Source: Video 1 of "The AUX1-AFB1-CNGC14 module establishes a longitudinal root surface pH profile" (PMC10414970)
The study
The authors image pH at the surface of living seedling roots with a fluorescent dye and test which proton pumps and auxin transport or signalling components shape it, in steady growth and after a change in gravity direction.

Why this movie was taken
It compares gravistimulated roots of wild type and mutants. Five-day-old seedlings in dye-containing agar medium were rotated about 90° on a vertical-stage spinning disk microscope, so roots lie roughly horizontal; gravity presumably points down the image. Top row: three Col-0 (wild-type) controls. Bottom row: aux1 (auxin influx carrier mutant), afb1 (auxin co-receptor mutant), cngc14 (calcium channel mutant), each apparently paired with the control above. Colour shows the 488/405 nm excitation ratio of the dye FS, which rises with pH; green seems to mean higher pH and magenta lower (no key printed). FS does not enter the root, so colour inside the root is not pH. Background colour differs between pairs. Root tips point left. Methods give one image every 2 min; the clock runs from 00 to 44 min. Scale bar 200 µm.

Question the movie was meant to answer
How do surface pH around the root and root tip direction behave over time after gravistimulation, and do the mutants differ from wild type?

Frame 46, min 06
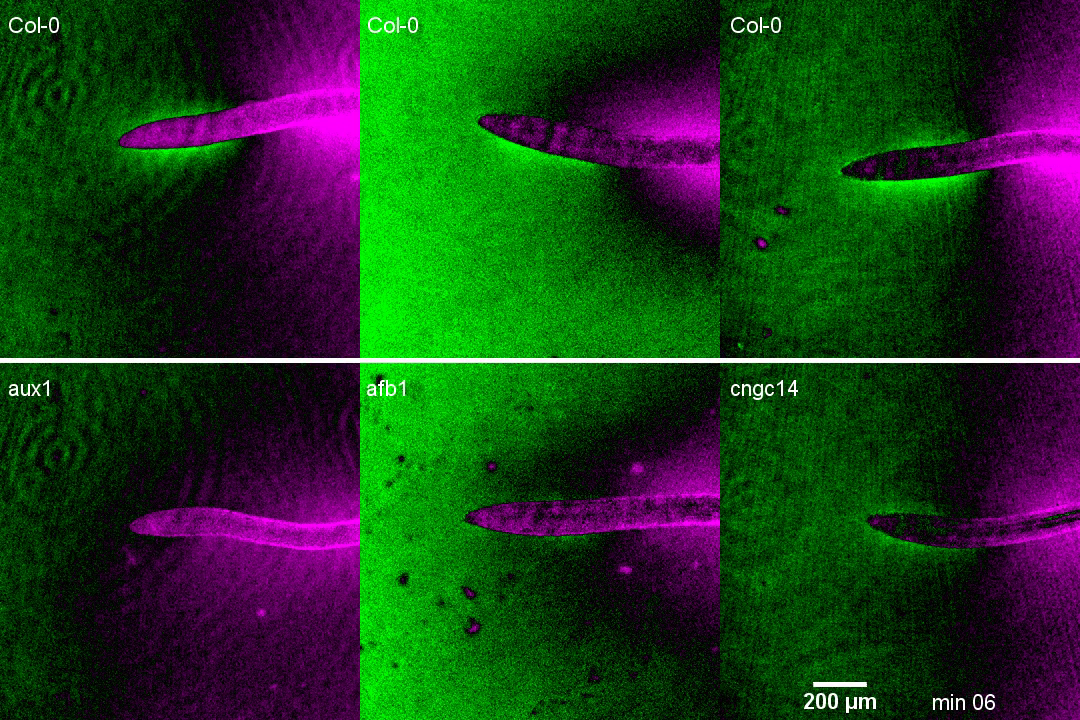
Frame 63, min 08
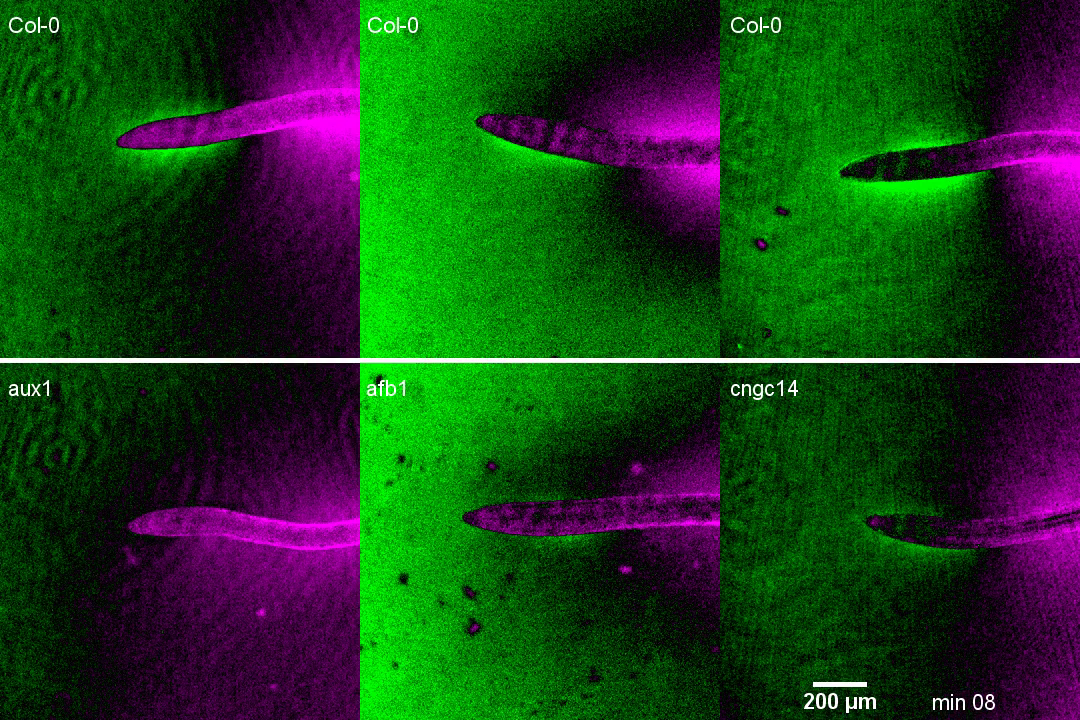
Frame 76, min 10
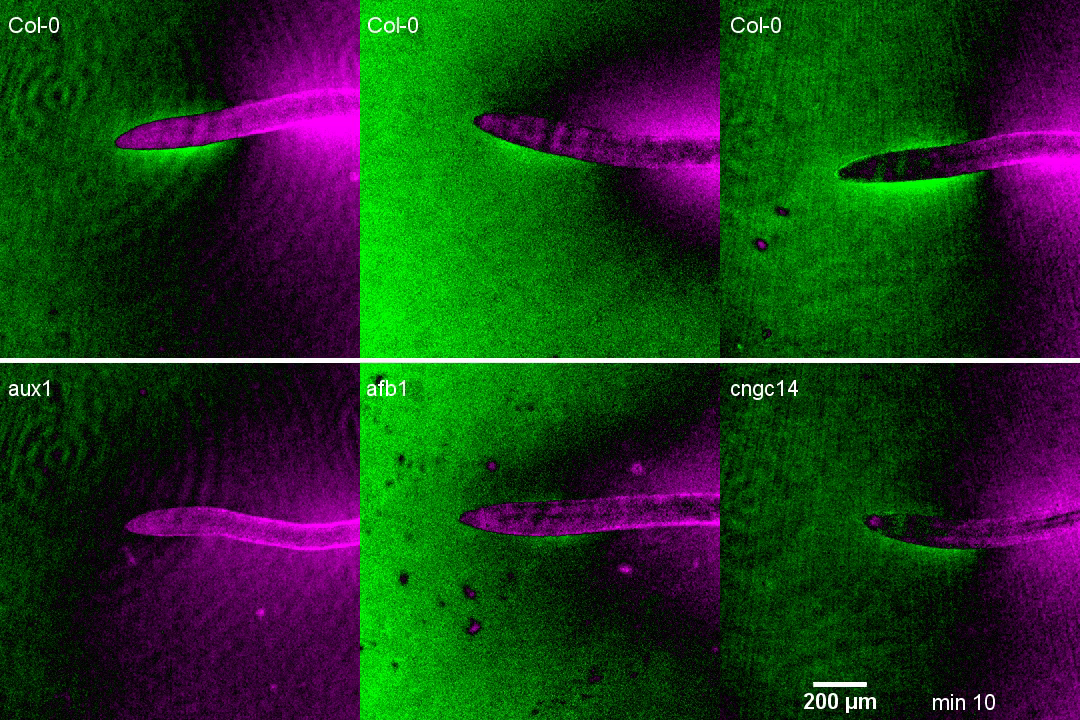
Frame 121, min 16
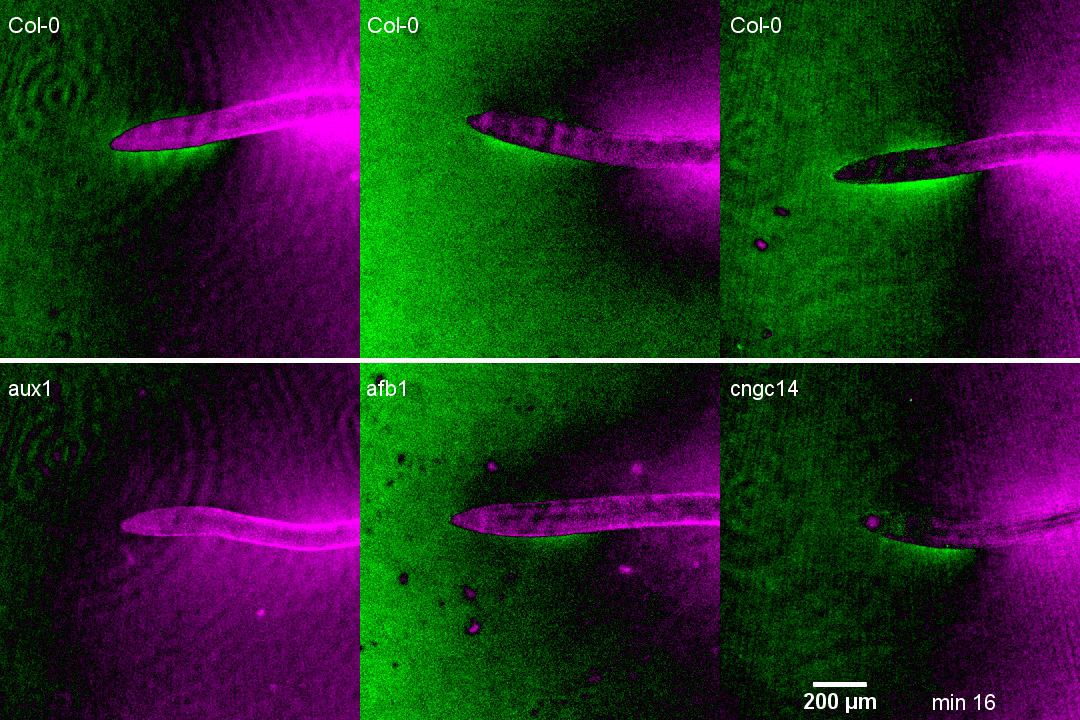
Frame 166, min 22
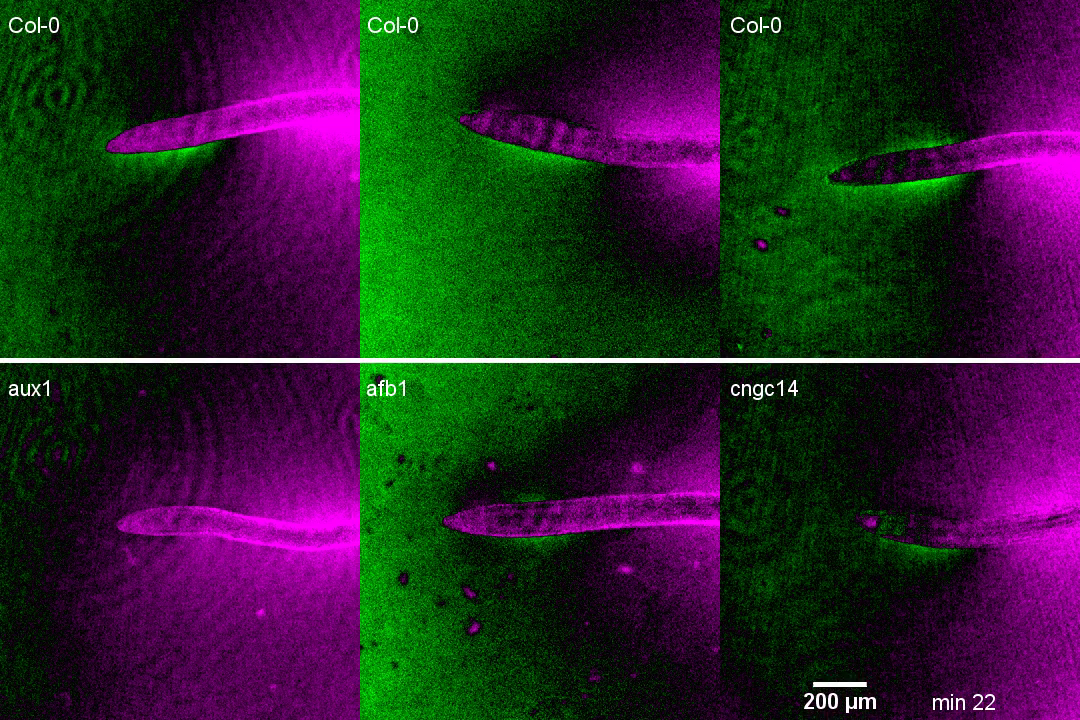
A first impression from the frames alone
Afb1 turns as far as wild type although its early surface pH asymmetry is weak. The afb1 root has at most a faint lower band until about min 14, yet it has begun to turn by about min 16 and reaches roughly 8-10° by min 44. Its tip also advances about 240 µm, against about 180-200 µm in its control. A strong early alkaline band therefore may not be required for turning. Alternatively, faster elongation may let a smaller fractional difference between flanks produce the same angle. The bright background of this pair may hide part of the early signal.

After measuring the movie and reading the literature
One fast-growing afb1 root bends like wild type
The only afb1 mutant root in this movie turns as far in 44 minutes as three wild-type roots despite a weaker early pH difference between its flanks, but it grows faster than they do, and the paper's averages show that afb1 roots usually bend about three times less.

What cannot be tested comes first: the movie holds one afb1 root, so nothing here speaks for the genotype.

When a root is laid on its side, auxin collects below, the lower flank becomes more alkaline relative to the upper one, and the tip turns down. AFB1 is the receptor for the fastest part of this response. The first reader saw that the afb1 root turns as far as its control although its early alkaline band is faint, and asked whether the band is dispensable.

Both halves of the observation hold. Registering the tip outline gives 8.3° for the one afb1 root, against 9.1°, 10.6° and 8.8° for three wild-type roots and no downward bend for one aux1 root. The afb1 root is still the lowest of the four that bend, and may start a few minutes later. It grew fastest, 5.56 against 4.13 µm/min in its control, and so bent least per micrometre (3.4° against 5.0-7.2° per 100 µm).

The early signal is weak. After local background subtraction the flank difference over min 2-8 is 32 display units in afb1 and 54, 56 and 76 in the wild-type roots; the lower band alone is 37 against 117, 140 and 58. In 3 of 3 wild-type roots the difference grows within 8 min as the upper halo fades; in afb1 it barely changes. My earlier measurement of the pair alone suggested equal lower bands; the matched four-root test went against that and I withdraw it. The asymmetry is weak, not absent. These are uncalibrated colours, with saturation at the start of the paired control.

The paper settles the general point. Fig 5c plots both quantities for 11 afb1-3 and 9 wild-type roots: about 4° against about 12.5°, with a weak, slowly rising pH ratio. The text says the same. The movie root lies above its genotype's spread. I first called its control weak too, but wild-type averages range from about 6.5° to 14° between panels, so that is dropped. Faster afb1-3 growth is also in print. Prigge et al., opened, found the early afb1 defect in one of two experiments.

My reading, at about 80%, is root-to-root variation, with fast elongation letting a smaller flank difference reach the same angle. That second part fits the first reader's own alternative but is untested, and speed alone cannot explain the average mutant, which is fast and bends little. That a strong early band is unnecessary for normal turning is not shown. What is left as new is an anecdote about one root.

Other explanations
1) A strong early alkaline band is dispensable for bending at the wild-type rate. For: 1 of 1 afb1 root bent 8.3° with the weakest early lower band and flank difference of four roots. Against: 11 afb1-3 roots bend about a third as far on average (Fig 5c); lowest bend per µm here; asymmetry not zero. About 0.08. The weaker statement, that some bending occurs with a shallow slow gradient, is in the paper.
2) Faster elongation lets a smaller fractional difference give the same angle. For: 5.56 against 4.13 µm/min and 3.4 against 5.0° per 100 µm. Against: average afb1-3 is fast but bends less; one root. Contributes in this root: about 0.5 (overlaps with the best explanation).
3) Unequal starting angle. Control axis about 13° above horizontal, afb1 about 2° above; Methods keep 90°±10°, by a definition that may differ from mine. Against: Col-0 roots starting 5-8° below horizontal bend 8.8-10.6°, so the effect is small. About 0.15 contributing.
4) Artefact. Angle: unlikely (aux1 flat, residual SD 0.3°). Weak early band hidden by bright background: tested and not supported, since it stays lowest after local subtraction in all three distance bands, though saturation and unequal backgrounds limit the size of the difference. About 0.1.

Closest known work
PMC10414970 (opened): same experiment with replicates; same weak, slow afb1 pH gradient; differs in that mean afb1 bending is about a third of wild type, so the movie root is not typical.
PMC7048394, Prigge et al. 2020 (opened): nearest independent paper. AFB1 acts in the early gravitropic phase; the afb1 single mutant had a reduced early response in one of two experiments and plateaued later at a larger angle. So a variable early defect is already published; no surface pH or per-root growth rate tied to it.
PMC10468202 (opened): Insight article, summary only. PMC10264606 (opened): only reference-list hits.
Serre et al. 2021 and Shih et al. 2015, cited by the source for slow bending, were not opened.
Left as new: only that 1 of 1 fast afb1 root bent like wild type, an anecdote.

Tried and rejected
Mid-line angles from edge tracing: control upper edge unreliable. First outline registration: clipped score, 10-14° with jumps of about 2°; replaced by a check. Flank measures on the pair only suggested an afb1 lower band about equal to its control; the four-root version with edges guided by hand-read anchors contradicts this and is used. 'Weak control' dropped. cngc14 not measured: tip out of focus. Literature searches 11, 12, 16, 17 and 22 found no report of afb1 bending normally with a weak pH gradient.

